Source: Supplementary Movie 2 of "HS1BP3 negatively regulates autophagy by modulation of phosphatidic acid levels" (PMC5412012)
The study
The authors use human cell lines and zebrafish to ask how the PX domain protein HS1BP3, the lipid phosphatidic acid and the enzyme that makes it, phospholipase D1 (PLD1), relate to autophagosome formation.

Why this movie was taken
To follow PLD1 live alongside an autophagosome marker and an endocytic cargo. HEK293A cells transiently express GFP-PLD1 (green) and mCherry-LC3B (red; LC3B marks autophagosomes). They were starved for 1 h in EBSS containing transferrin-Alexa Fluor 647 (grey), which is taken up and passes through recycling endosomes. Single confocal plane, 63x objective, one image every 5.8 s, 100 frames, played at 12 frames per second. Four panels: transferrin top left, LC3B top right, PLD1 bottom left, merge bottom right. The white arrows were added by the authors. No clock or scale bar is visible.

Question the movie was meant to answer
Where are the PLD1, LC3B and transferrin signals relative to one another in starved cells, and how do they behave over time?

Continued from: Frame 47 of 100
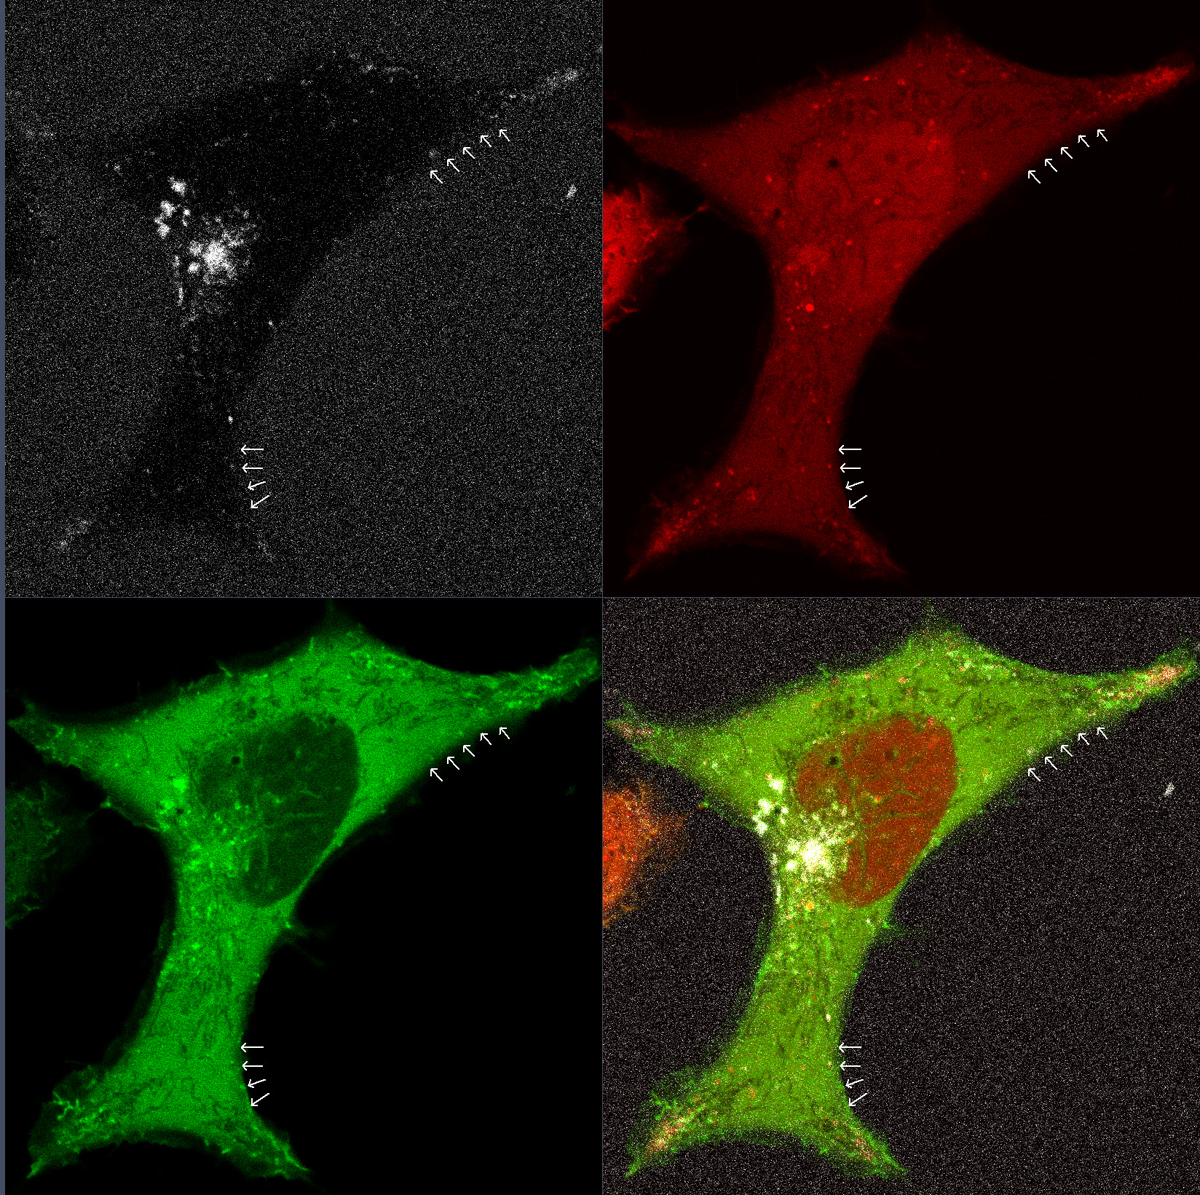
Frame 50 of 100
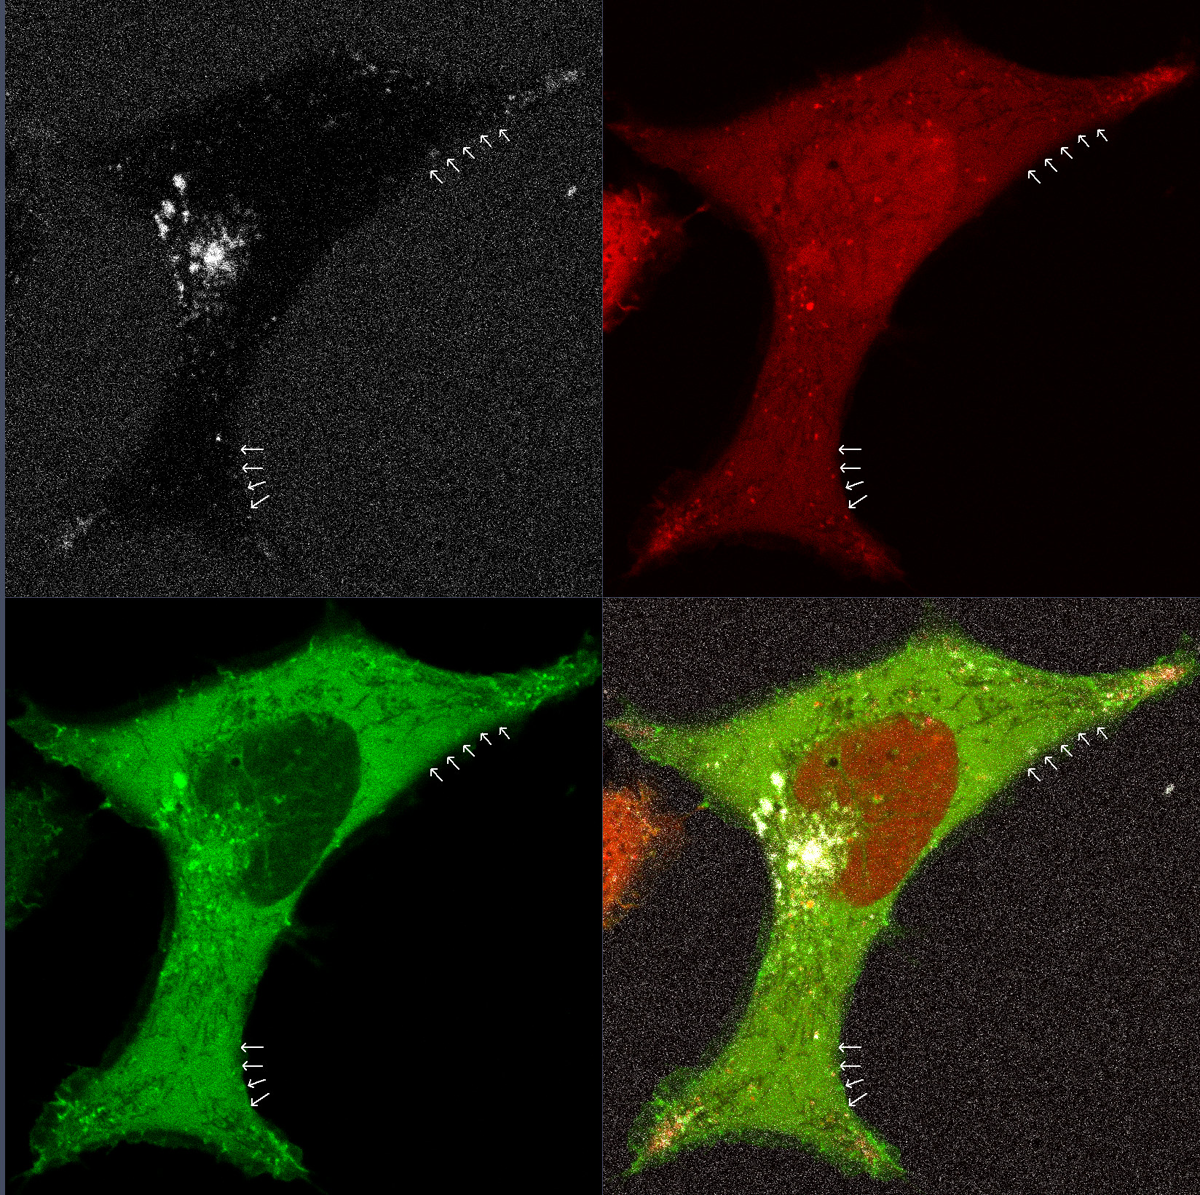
The cell advances both structures by the lower arrows, one in a single jump and one in short steps. The slow structure moves past the second arrow with transferrin and LC3B at the same position in each frame and a distinct PLD1 spot immediately behind. After more than a minute of matched movement, a joint run is the best reading, although PLD1 lies beside the other two signals rather than on top of them. It could occupy one end of the organelle or an attached vesicle.

The brighter carrier stays almost in place for about 12 s, then lies deeper in the waist and nearer the lower end of the cell within one 5.8 s step. Pause and jump fit motor-driven transport, probably along a microtubule, better than slow drift. A strong LC3B punctum arrives with it, so these two markers probably share a moving membrane. PLD1 is not clearly enriched on this one.

The recycling core stays put, while the large PLD1-positive endosomes beside it shift slightly apart without obvious merging or splitting. PLD1 threads across the nucleus fade, probably through a small focus change. Faint transferrin persists at the innermost upper arrow, so the earlier fading probably was not departure.

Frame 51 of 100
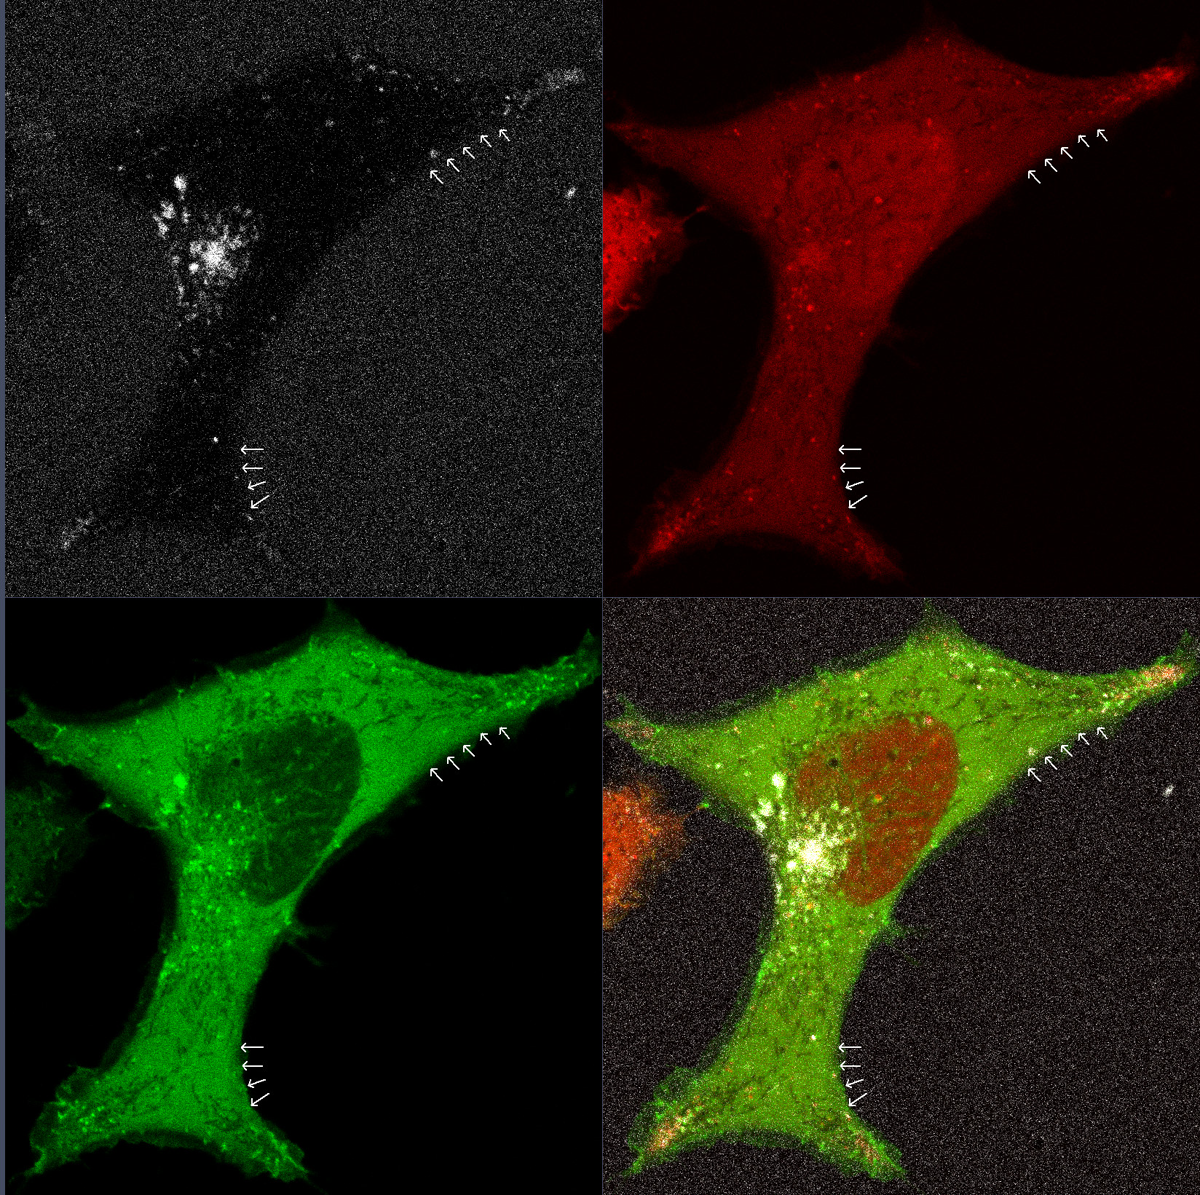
The bright transferrin carrier has stopped again. It shifts only slightly in these 5.8 s after its jump toward the lower end of the cell, and its LC3B punctum stops with it. Having jumped and paused together, the two are probably on one membrane or tethered; PLD1 shows no clear enrichment there. The slower structure by the lower arrows also barely moves, with transferrin and LC3B still coinciding and a PLD1 spot just beside them.

Most other changes look like refocusing toward the coverslip. PLD1 threads across the nucleus, puncta along the waist and thin margins all strengthen together, while the bright LC3B punctum below the recycling compartment weakens. The threads returning alongside those puncta suggests grooves in the underside of the nucleus. The paired signals persist in the new plane, which argues against neighbours stacked at different heights.

The transferrin spot at the innermost upper arrow brightens without moving, so it is still parked and its earlier dimming was not lasting cargo loss.

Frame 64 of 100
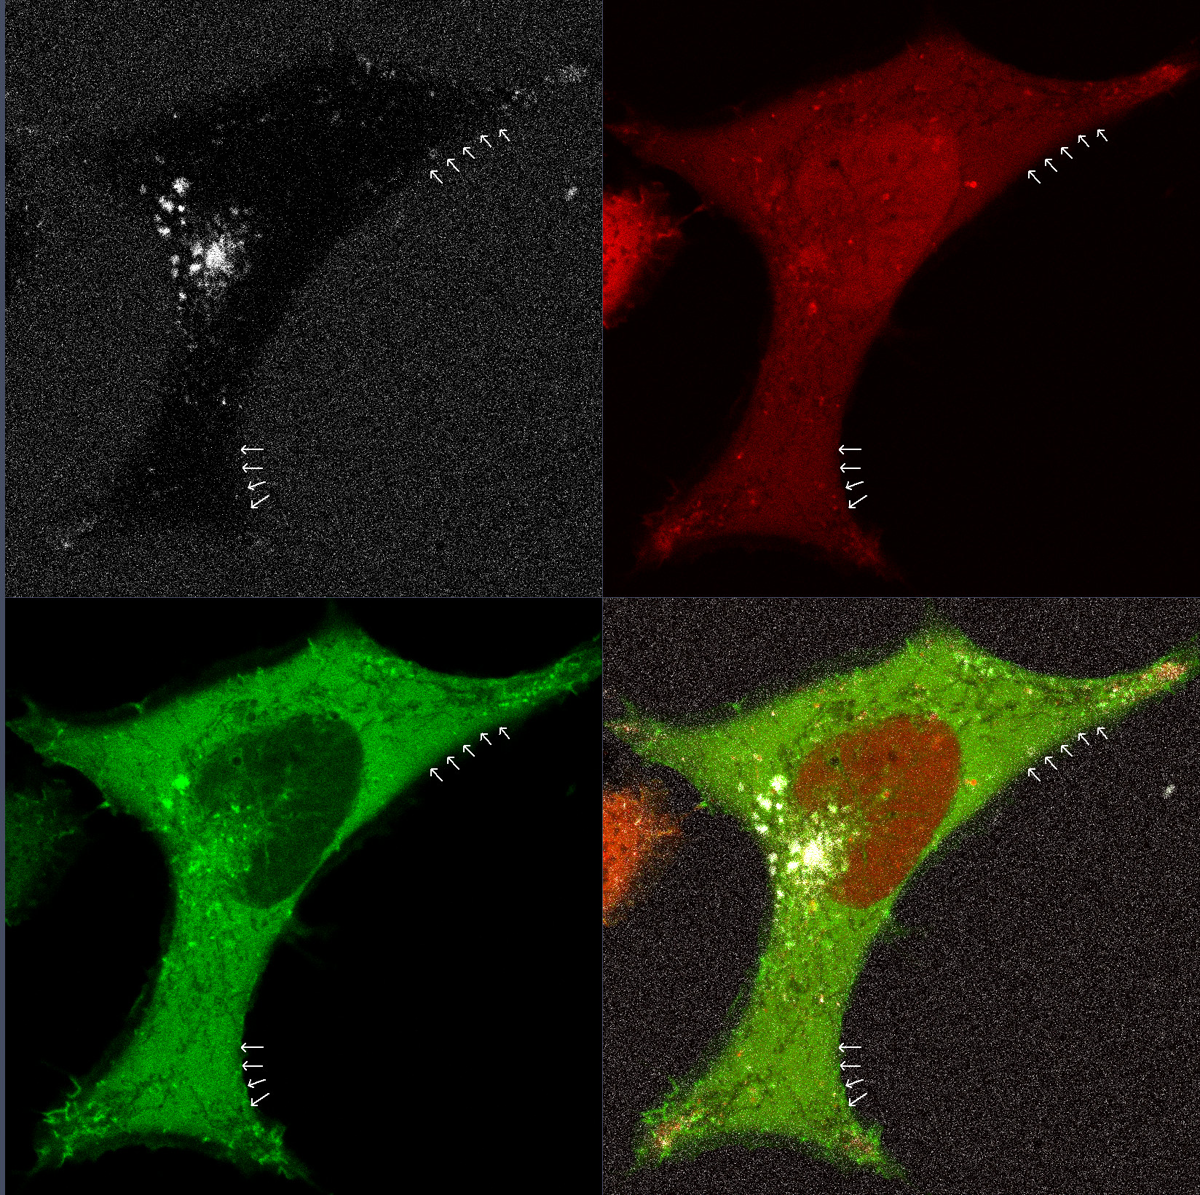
The cell carries the slow transferrin and LC3B structure on past the third lower arrow and toward the last, with PLD1 still just behind. More than two minutes of matched movement along the authors' marks make shared membrane, or a firmly attached cluster, the best explanation.

The bright carrier rests for most of the first 40 s, then runs back up the waist toward the recycling compartment in about 25 s and parks. LC3B keeps up with it, at the same place or a short step away, so this pair also travels together. The reversal fits microtubule cargo. PLD1 enrichment there is not clear.

The recycling hub keeps its place while transferrin endosomes beside it become rounder and more distinct, PLD1 brightest on the largest. Threads across the nucleus and thin margins fade together, so some of this is a slightly higher plane.

A bright LC3B body lies beside the nucleus on the far side from the hub, without obvious transferrin or PLD1. A similar body moved there earlier, so re-entry into the plane is likelier than new formation. At the lower tip away from the arrows, PLD1-lined membrane gathers into spiky folds, suggesting ruffling.

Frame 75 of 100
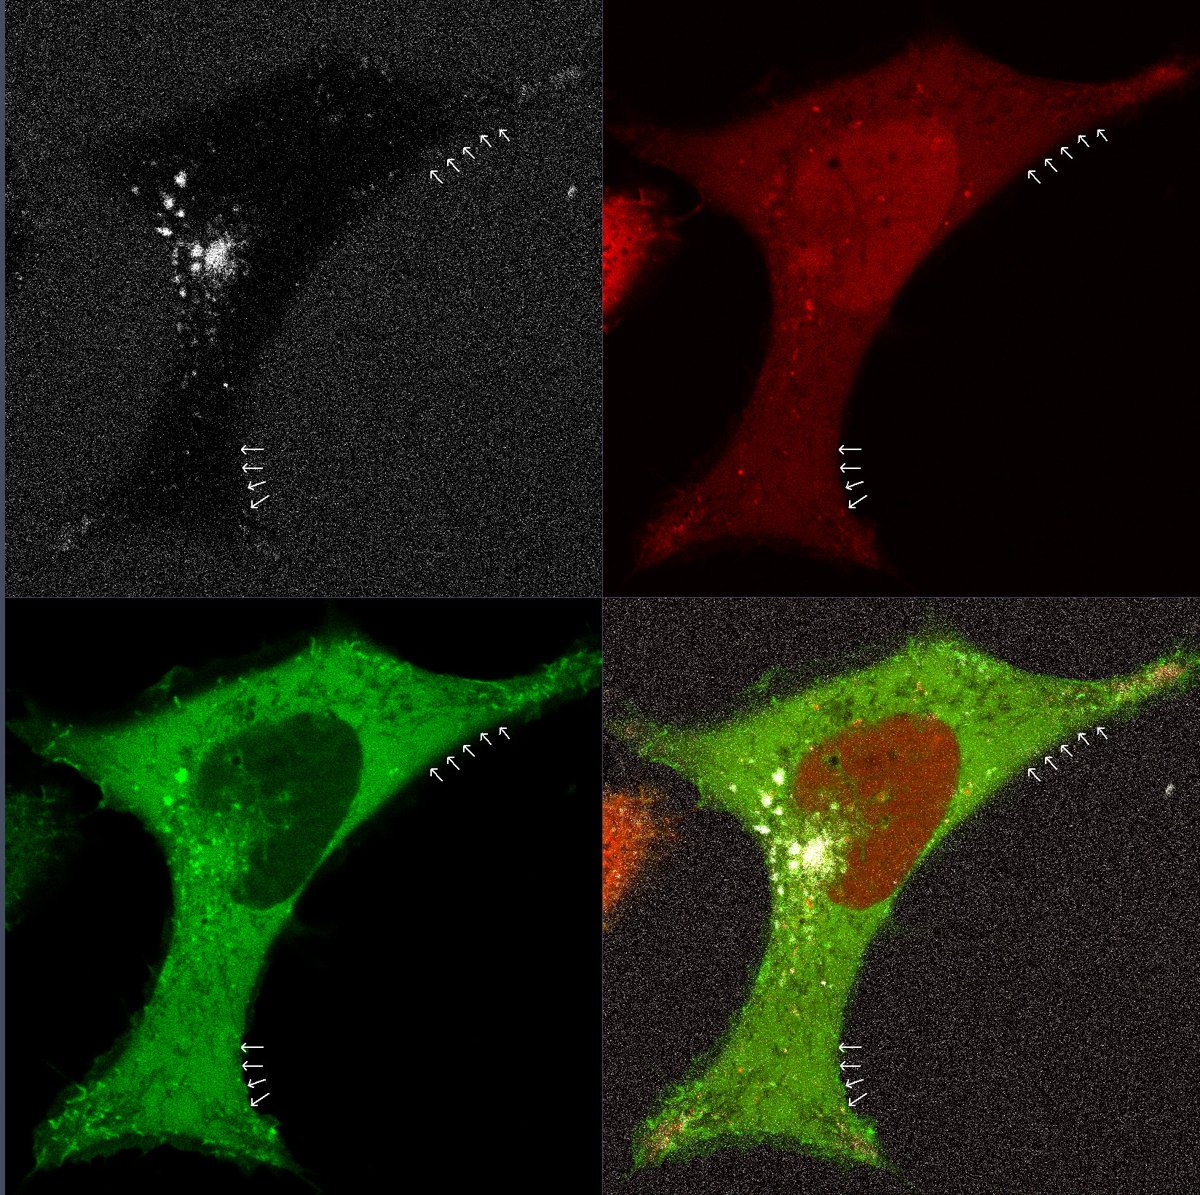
A bright LC3B body below the recycling compartment draws out into a tubule during this interval. From about 20 s in, a thin LC3B-positive strand extends from the rounded body across the waist and persists, with little transferrin. In other work, finger-like LC3-positive projections from recycling endosomes are autophagosome precursors (PMC11135841), while autolysosomes also tubulate (PMC6697732). A membrane marker would be needed to tell these apart.

The slow transferrin and LC3B structure creeps to the last lower arrow and just beyond, where both signals weaken. The bright waist carrier stays parked, then moves a little nearer the hub. Its LC3B fades to what spillover could give before that last step, so the pair may have separated, or LC3B may have been shed.

The hub stays anchored. Its fine transferrin strands draw into a more compact cluster, and a trail of small transferrin spots becomes clearer down the waist, partly because the plane may be lower. PLD1 remains on the largest endosomes. The LC3B body on the nucleus's far side persists in place.

The spot at the innermost upper arrow no longer stands out, through departure, cargo release, bleaching or focus.

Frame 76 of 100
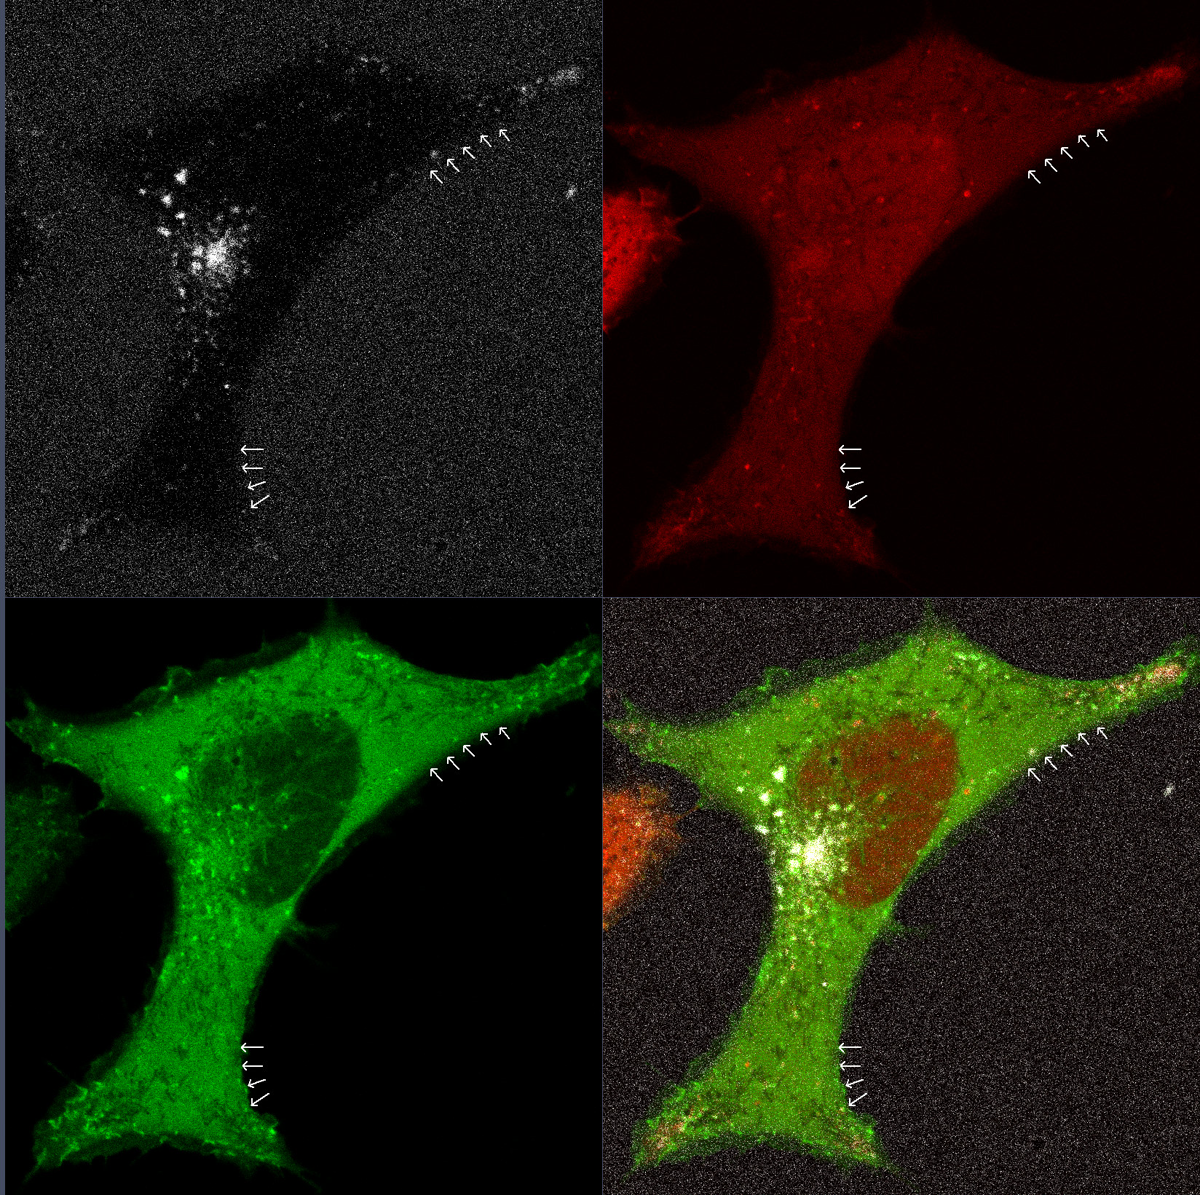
The cell probably does little new in these 5.8 s; a lower focal plane exposes more of its underside. PLD1-lined threads under the nucleus, fine spikes beside the waist and thin margins strengthen together, while the nucleus loses contrast in the LC3B channel. Small transferrin spots also emerge around the recycling core, along the upper margin and in the tips, so many carriers probably lie near the basal membrane.

The transferrin spot at the innermost upper arrow reappears in about the same place, so focus explains its disappearance better than departure or cargo loss. A carrier or membrane patch held near the coverslip fits.

The rounded LC3B body below the hub drops out while the tubule drawn from it remains, which suggests that the body lies higher in the cell and the tubule slopes down toward the base. The LC3B structure on the nucleus's far side stays in view without obvious transferrin. The waist transferrin spot barely moves, the slow structure sits at the last lower arrow, and PLD1 stays on the largest endosome.

